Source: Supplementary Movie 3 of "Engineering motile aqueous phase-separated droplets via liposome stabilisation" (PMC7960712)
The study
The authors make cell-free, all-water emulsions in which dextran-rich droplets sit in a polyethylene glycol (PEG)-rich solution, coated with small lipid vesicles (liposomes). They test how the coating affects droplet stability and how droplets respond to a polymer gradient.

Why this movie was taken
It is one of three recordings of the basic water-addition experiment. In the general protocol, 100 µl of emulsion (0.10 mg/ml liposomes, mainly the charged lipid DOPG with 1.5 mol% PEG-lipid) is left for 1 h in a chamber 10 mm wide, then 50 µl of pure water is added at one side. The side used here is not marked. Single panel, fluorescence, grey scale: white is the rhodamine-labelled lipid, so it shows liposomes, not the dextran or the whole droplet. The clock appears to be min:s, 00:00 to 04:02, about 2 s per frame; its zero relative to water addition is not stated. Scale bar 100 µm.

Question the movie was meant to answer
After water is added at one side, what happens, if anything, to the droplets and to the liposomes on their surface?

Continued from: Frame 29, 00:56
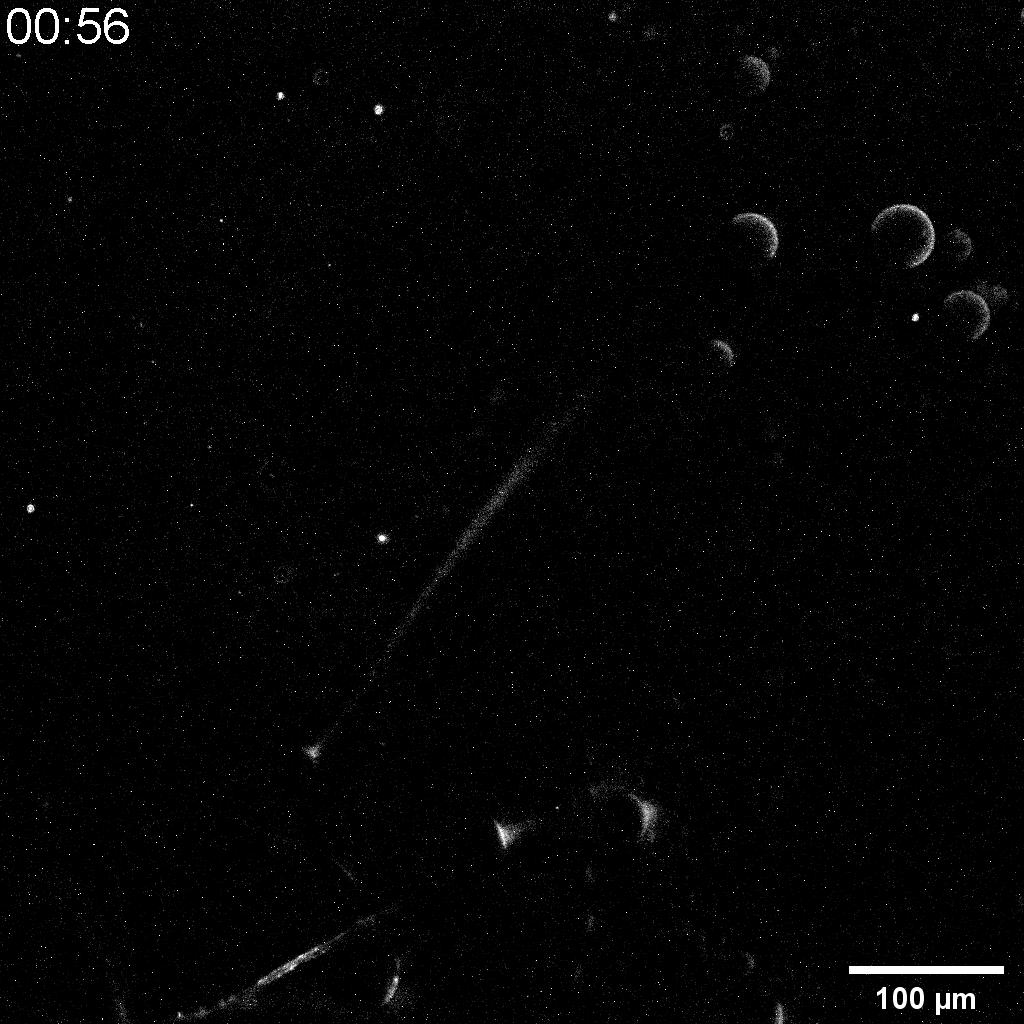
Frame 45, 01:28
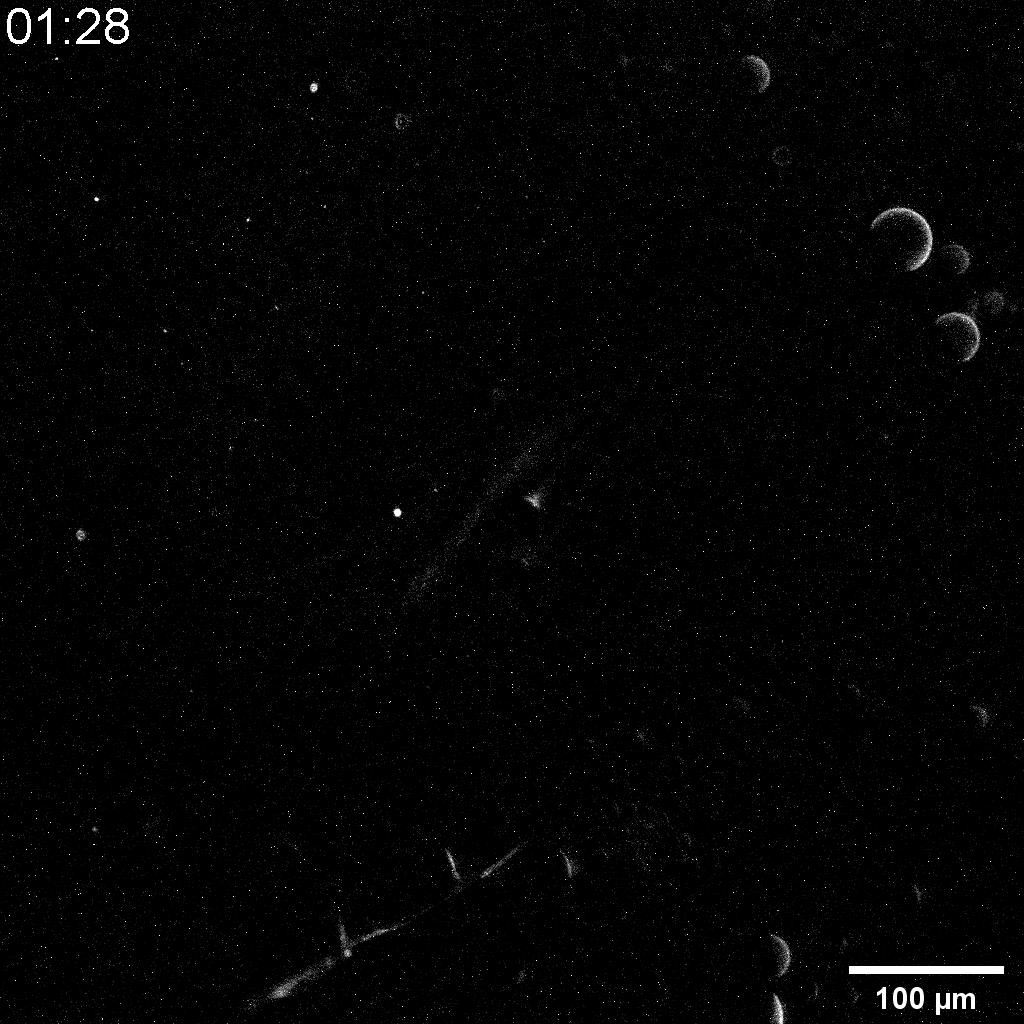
The rear-compaction sequence is repeating in the two droplets that followed the 60 µm one. The larger follower accelerates from about 4 to 10 µm/s; its cap narrows and brightens until 01:18, then shrinks to a dim triangle with a short, hazy tail. It does this near where its predecessor did about 40 s earlier, so location in the gradient probably matters more than an outward-moving front. The smaller follower reaches only 6–7 µm/s and is almost lipid-free, so high speed is not required for stripping. The 60 µm droplet's last lipid speck slows from about 12 to 7 µm/s as it nears the droplets ahead and is lost after 01:06, so its fate is unknown. The old wake stays put, broadening and fading.

On a capped droplet farther back, a rhodamine-bright speck drifting the opposite way reaches the front edge of the cap by about 01:14, slides rearward along the rim at about 1.6 µm/s, faster than free specks, and fades into the coat by about 01:26. It was probably captured and swept back by interfacial flow, though passage at another depth is not excluded.

Behind the wide droplet, lipid now forms a 200 µm line with short side branches, probably contact zones among packed, nearly bare droplets. The 00:56 triangle slows and becomes one branch, so I withdraw it as evidence that rear-pole compaction is general. The largest droplet stays still.

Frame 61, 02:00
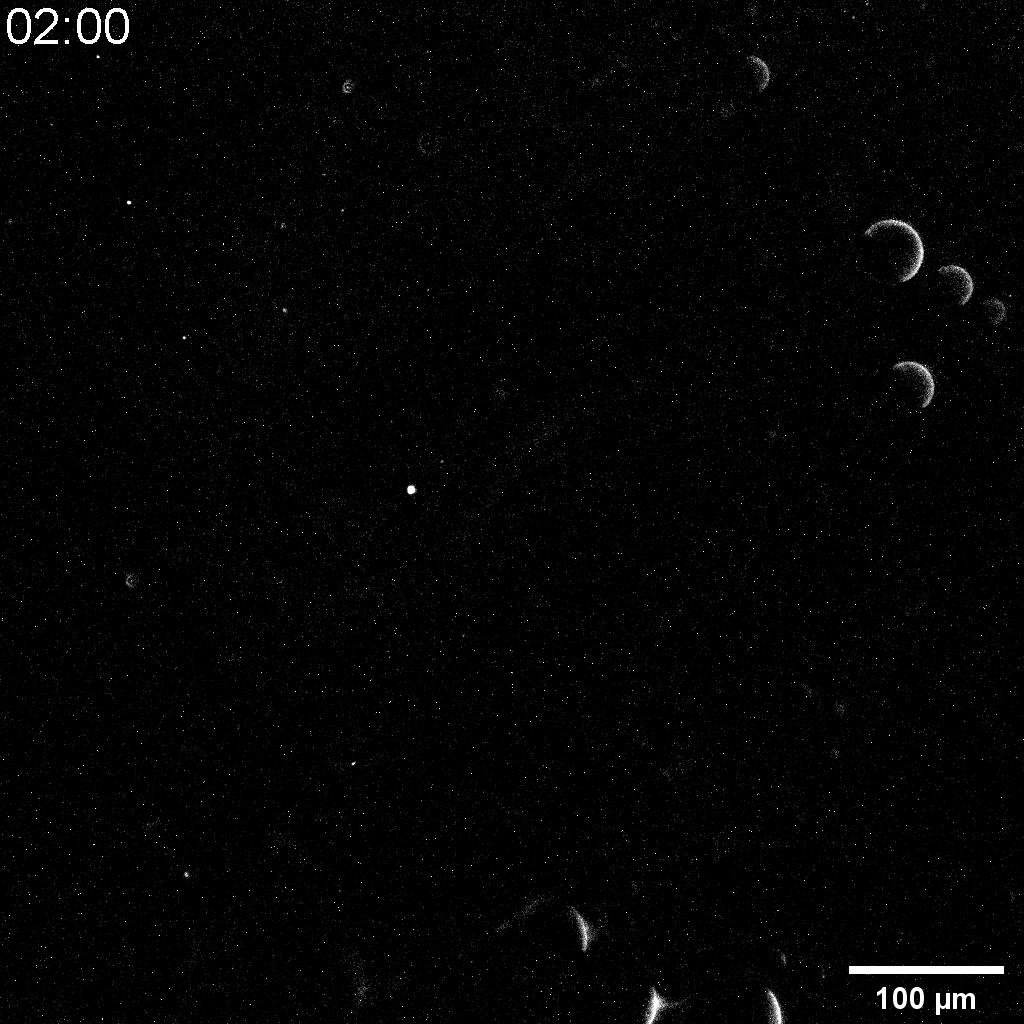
The larger follower appears to keep migrating after losing almost all its liposomes. Its dim triangle shrinks to a speck that continues the same way while free specks drift oppositely, slowing from about 9 to 4 µm/s. Probably the speck still rides the rear of a nearly bare, invisible droplet, slowed as the gradient weakens with place or time. The old wake fades almost completely as shed liposomes disperse or leave focus.

Behind, capping without stripping persists: the next droplet advances at roughly 1.4 µm/s with its crescent intact, and the largest creeps at about 0.3 µm/s. Beside it, a newly arrived capped droplet reaches a similar one at 01:56, and at 01:58 a single droplet replaces both. Its cap widens from about 22 to 28 µm and its lipid signal nearly doubles, which strongly supports coalescence with the two coats pooled in one rear cap.

The branched contact line breaks up and fades. Near it, one capped droplet accelerates from under 2 to about 5 µm/s, its lipid gathering into a three-pointed mass with a rearward tail. This partly restores my case that rear-pole compaction is general, although contact with unlabelled droplets could shape it too.

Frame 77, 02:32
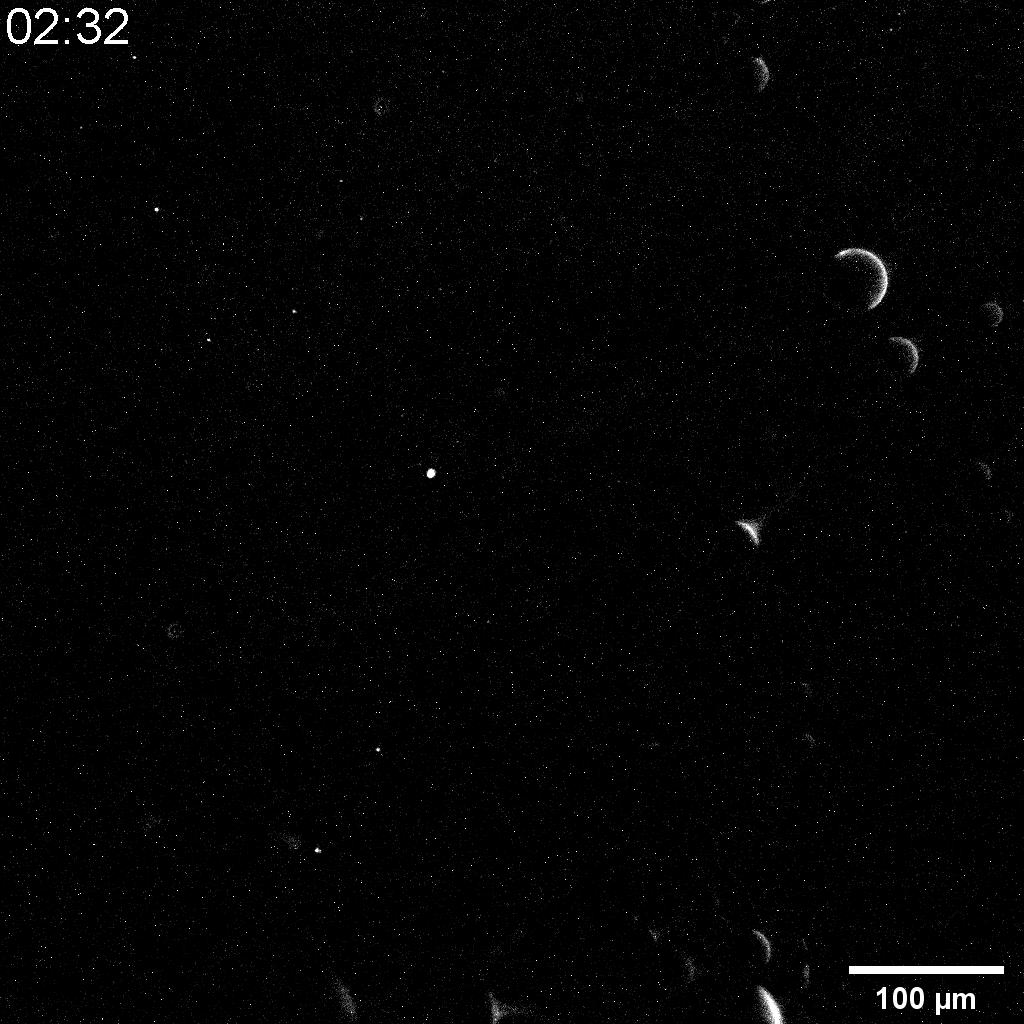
Rear-pole compaction has now begun in the next isolated droplet, so its intact crescent at 02:00 was an earlier stage, not lasting resistance to stripping. The droplet accelerates steadily, from about 2 to between 6 and 7 µm/s, while its cap contracts from roughly 35 to 20 µm across and becomes a bright triangle with a faint rearward tail. No neighbouring lipid-marked droplet touches it, so contact is a less likely cause here; surface flow is probably again crowding liposomes rearward and starting to shed them.

The largest droplet, long almost motionless, also quickens to about 1 µm/s with its broad cap intact. A small capped droplet slips past it at about 2 µm/s. Forcing is probably strengthening along their path or over time, while distant specks still drift differently.

Near the former contact line, a capped droplet's lipid joins the three-pointed mass by 02:06, then dims and nearly stalls. That suggests contact or coalescence, but no merger is resolved.

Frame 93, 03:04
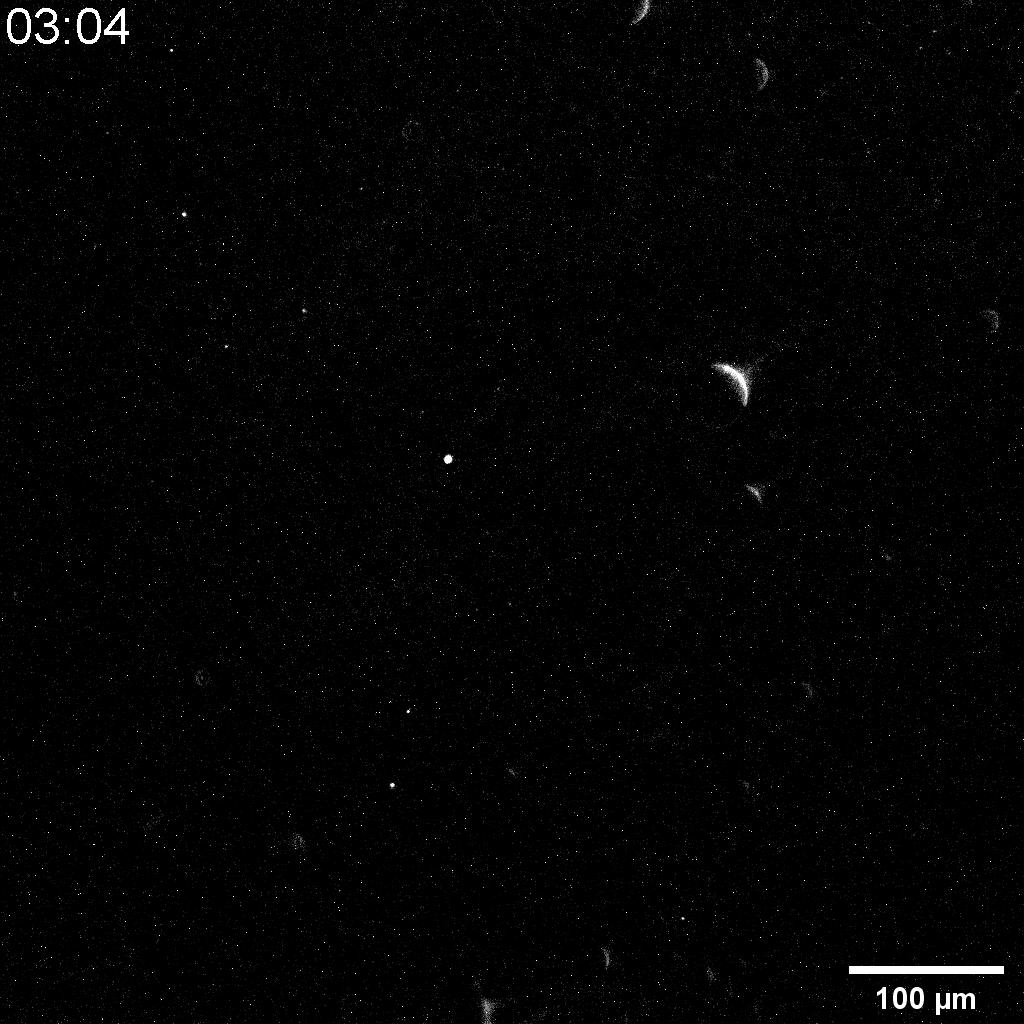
The largest droplet has now entered the compaction sequence too, so neither its size nor its long standstill protected its liposome coat. It accelerates steadily from about 2 to 6 µm/s while its cap, which had covered over half the rim, contracts from about 41 to 33 µm across. The cap brightens and thickens, and by 03:04 its rear is peaked with a faint haze trailing, so liposomes are probably starting to shed at the rear pole.

The smaller droplet that passed it speeds up from about 3 to 5 µm/s and shrinks to a dim triangle close to where its predecessor was a triangle at 02:32. That predecessor fades to a barely visible speck, still moving at 6–7 µm/s. Two capped droplets farther back along this path stay nearly still with their coats intact. Position in the gradient therefore probably sets when stripping begins. Yet one capped droplet off this path, motionless throughout, has had its cap shrink from about 130–135° at 02:00 to 93–110° of the rim and its lipid signal fall by roughly 40%, with no wake. Bleaching is unlikely, since a drifting speck does not dim, so slow coat loss or a change of depth may occur without migration. Specks still drift oppositely, so bulk flow may contribute.

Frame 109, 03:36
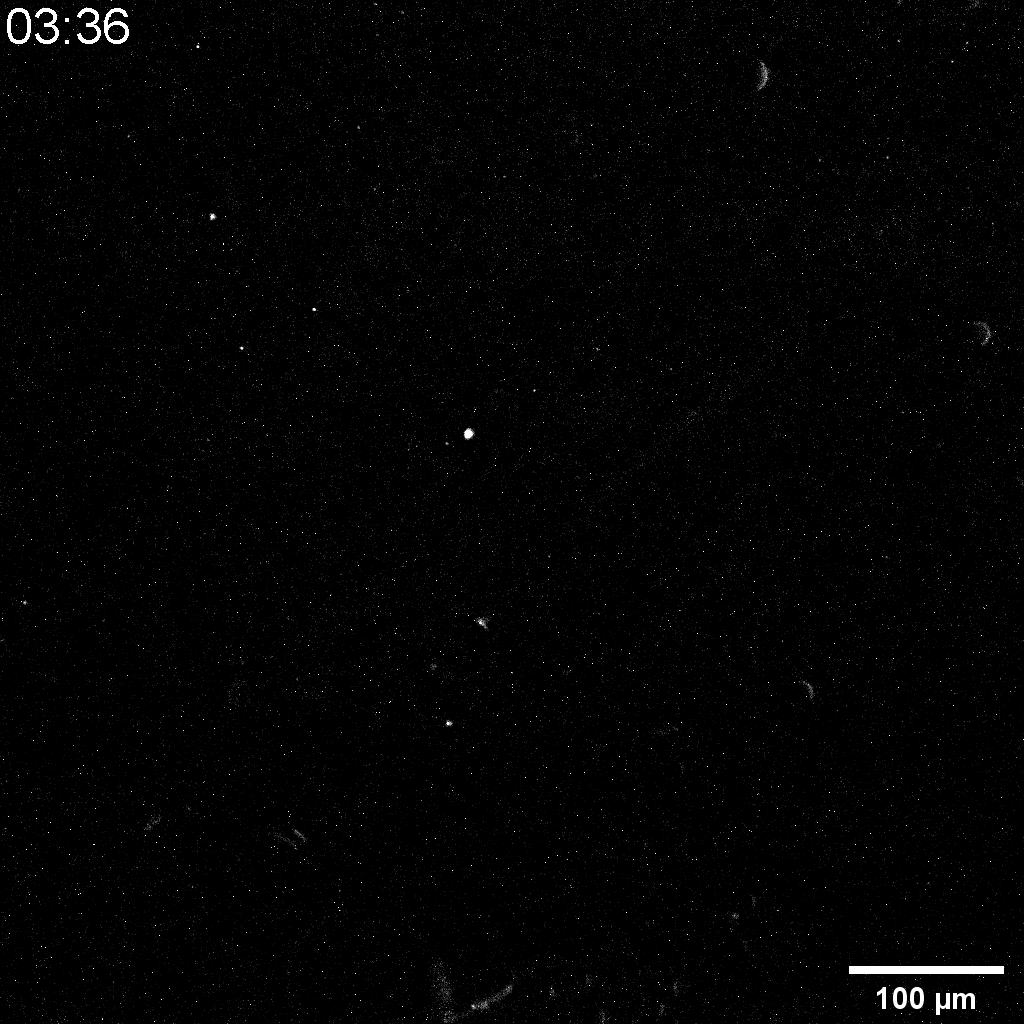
The largest droplet has now shed nearly its whole liposome coat while migrating at an almost constant speed. It moves at about 6.5 µm/s, then holds near 7.5 before easing to about 7, while its lipid contracts from a crescent 33 µm across to a triangle by 03:10 and a patch about 10 µm wide by 03:36. Its straight wake lengthens to roughly 130 µm by 03:26, then fades to near background as released liposomes probably disperse or leave focus. Stripping therefore needs no continued acceleration, and motion does not depend on a thick coat. This droplet never approaches the first one's 17 µm/s. Part of that may be size, since it is about 42 µm wide against 58 and a larger droplet spans a larger difference in interfacial tension, which sets Marangoni flow speed (PMC11082165). But a slightly smaller follower reached 10 µm/s earlier, so a gradient weakening with time or place probably contributes.

The smaller droplet ahead holds about 5 µm/s until its lipid vanishes around 03:30. Behind, capped droplets barely move and leave no wake, linking rapid stripping to fast migration, though the motionless one still slowly dims. Specks still drift oppositely. Faint streaks among the droplets farthest ahead may be new contact zones.

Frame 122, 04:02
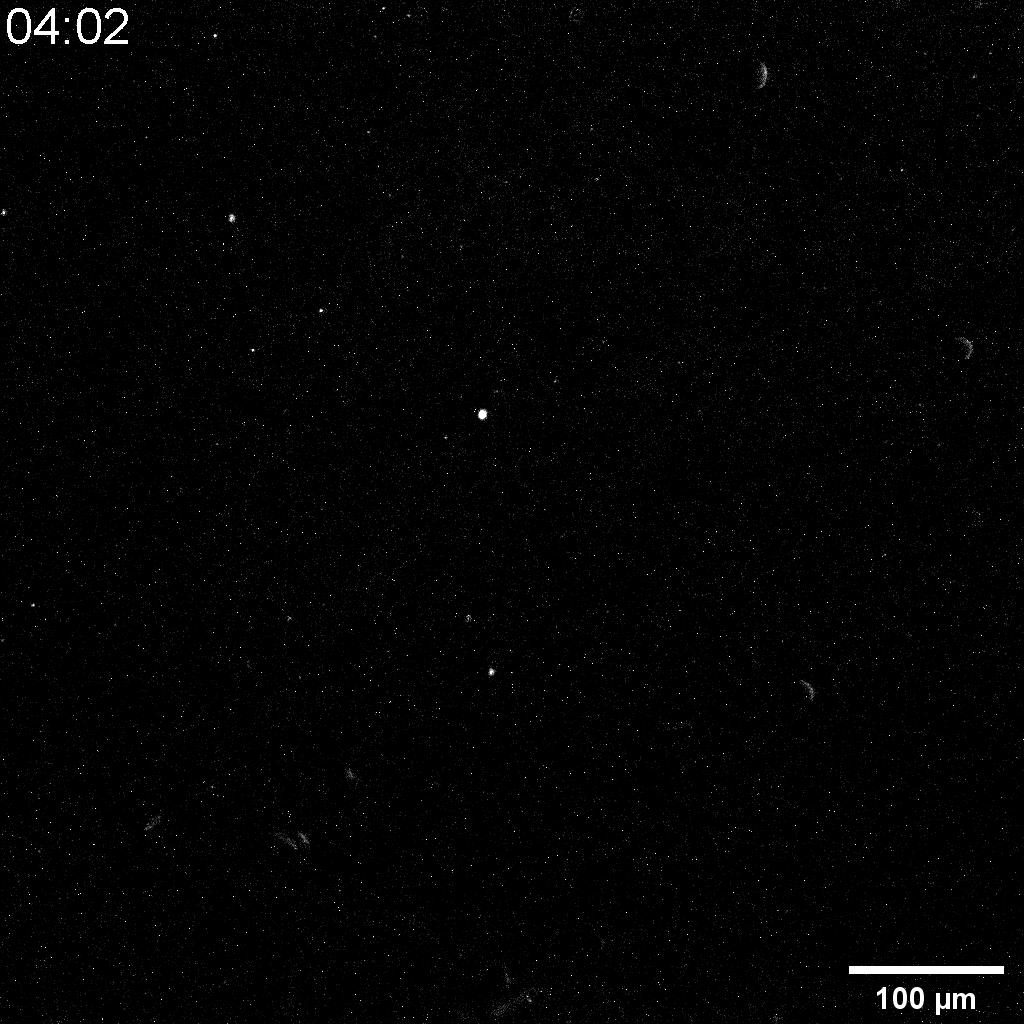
The largest droplet is probably still migrating although almost stripped of liposomes, and the fluid beside it now reveals its unseen body. Its rear patch dims to a faint speck and slows from about 7 to 4 µm/s, without changing its general direction. A rhodamine-bright speck about 60–70 µm ahead is swept rearward at up to about 4 µm/s as the patch approaches and passes about 30 µm away, then falls below 1 µm/s, the pace of distant specks. So strong local backflow adds to the weak background drift. This supports interfacial slip that sends outer fluid rearward and pushes the droplet forward, though fluid displaced around the body could contribute.

Behind, one capped droplet creeps at about 0.6 µm/s and two barely move. They leave no wake, again linking rapid stripping to fast migration, but the one that never moved now keeps lipid on only about 90° of its rim and roughly a third of its original signal, so coat loss or a change of depth is possible without travel. The contact zones farthest ahead fade. Overall, the exposed droplets polarise, move bare side first and, when fast, shed their coats quickly; the slowing fits a weakening gradient.

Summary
Dextran-rich droplets sit in a PEG-rich phase, with liposomes adsorbed but mobile on their low-tension surfaces. Adding water should create a polymer gradient; uneven interfacial tension then probably drives surface flow rearward, pushing each droplet forward and sweeping its liposomes back. At 00:00 the droplets were already capped and were soon moving bare side first. The 60 µm droplet accelerated from about 1 µm/s to 17 µm/s by 00:46. Its cap contracted throughout, from about 230° of the rim at 00:00 to 200° at 00:26 and 165° at 00:34, then into a triangle at 00:42, while a wake of shed liposomes grew to nearly 300 µm by 00:56. Followers repeated this around 01:10–01:30, another droplet from 02:32, and the largest of that group from 03:04 to 03:36, at lower speeds. Some labelled remnants kept moving, so nearly bare droplets probably still migrated. A few pairs very probably coalesced, pooling their lipid in one rear cap (00:24, 01:58). The slowest droplets kept crescents to 04:02, though one thinned. Elsewhere, a very wide droplet withdrew as lipid lines formed and broke up, probably contact zones between nearly bare droplets.

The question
The droplets migrate bare side first, and their liposomes gather into rear caps; on faster droplets the caps shrink to a point and are shed into a wake. The movie answers this clearly for what the liposomes do: see 00:00 and 00:22 for capping and motion, 00:38 for compaction with a plume, 01:28 for the old wake and a follower's triangle, and 04:02 for depletion. It answers only partly for cause and fate. Cap formation precedes the clock, the water side is unmarked and dextran is unlabelled, so migration up or down the gradient and dissolution cannot be established here. Companion recordings help: a PEG-rich addition produced no detectable motion, a dextran-rich one shifted droplets whose coats stayed even all round, and droplets without liposomes still moved. Caps and wakes are therefore not a general result of adding liquid, and liposomes are not the motor. In a related system, droplets swim by Marangoni flow toward conditions that favour dissolution (PMC11082165), which would mean toward the water.

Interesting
Liposomes leave through a single rear point, in a narrow wake. Converging surface flow may crowd them until viscous drag pulls them off, as in tip streaming. I am fairly sure of shedding, less of mechanism. Labelling dextran would show whether droplet material leaves too; 3D tracking of sparse liposomes would map the flow.

Droplets of different sizes strip in turn, several at similar places along their path, with later ones slower. Local gradient strength may set the onset, while the gradient weakens over time. Size also matters, probably: the widest of them was fastest, and a larger droplet spans a larger tension difference. I am moderately sure. Labelled PEG and dextran, imaged while varying water volume, with droplets of equal size, would test this.

One capped droplet stays still for four minutes, yet its cap halves from about 175° to 90° and turns slightly, and its lipid signal falls to about a third while a free speck does not dim. Polarisation may need less forcing than migration, or the droplet may be pinned to the chamber while its surface still flows; a companion recording also shows a large droplet's leading side losing its liposomes before that droplet starts to move forward. I am sure of the stillness, unsure why. Passivated glass, z-stacks and tracer beads would separate these possibilities.

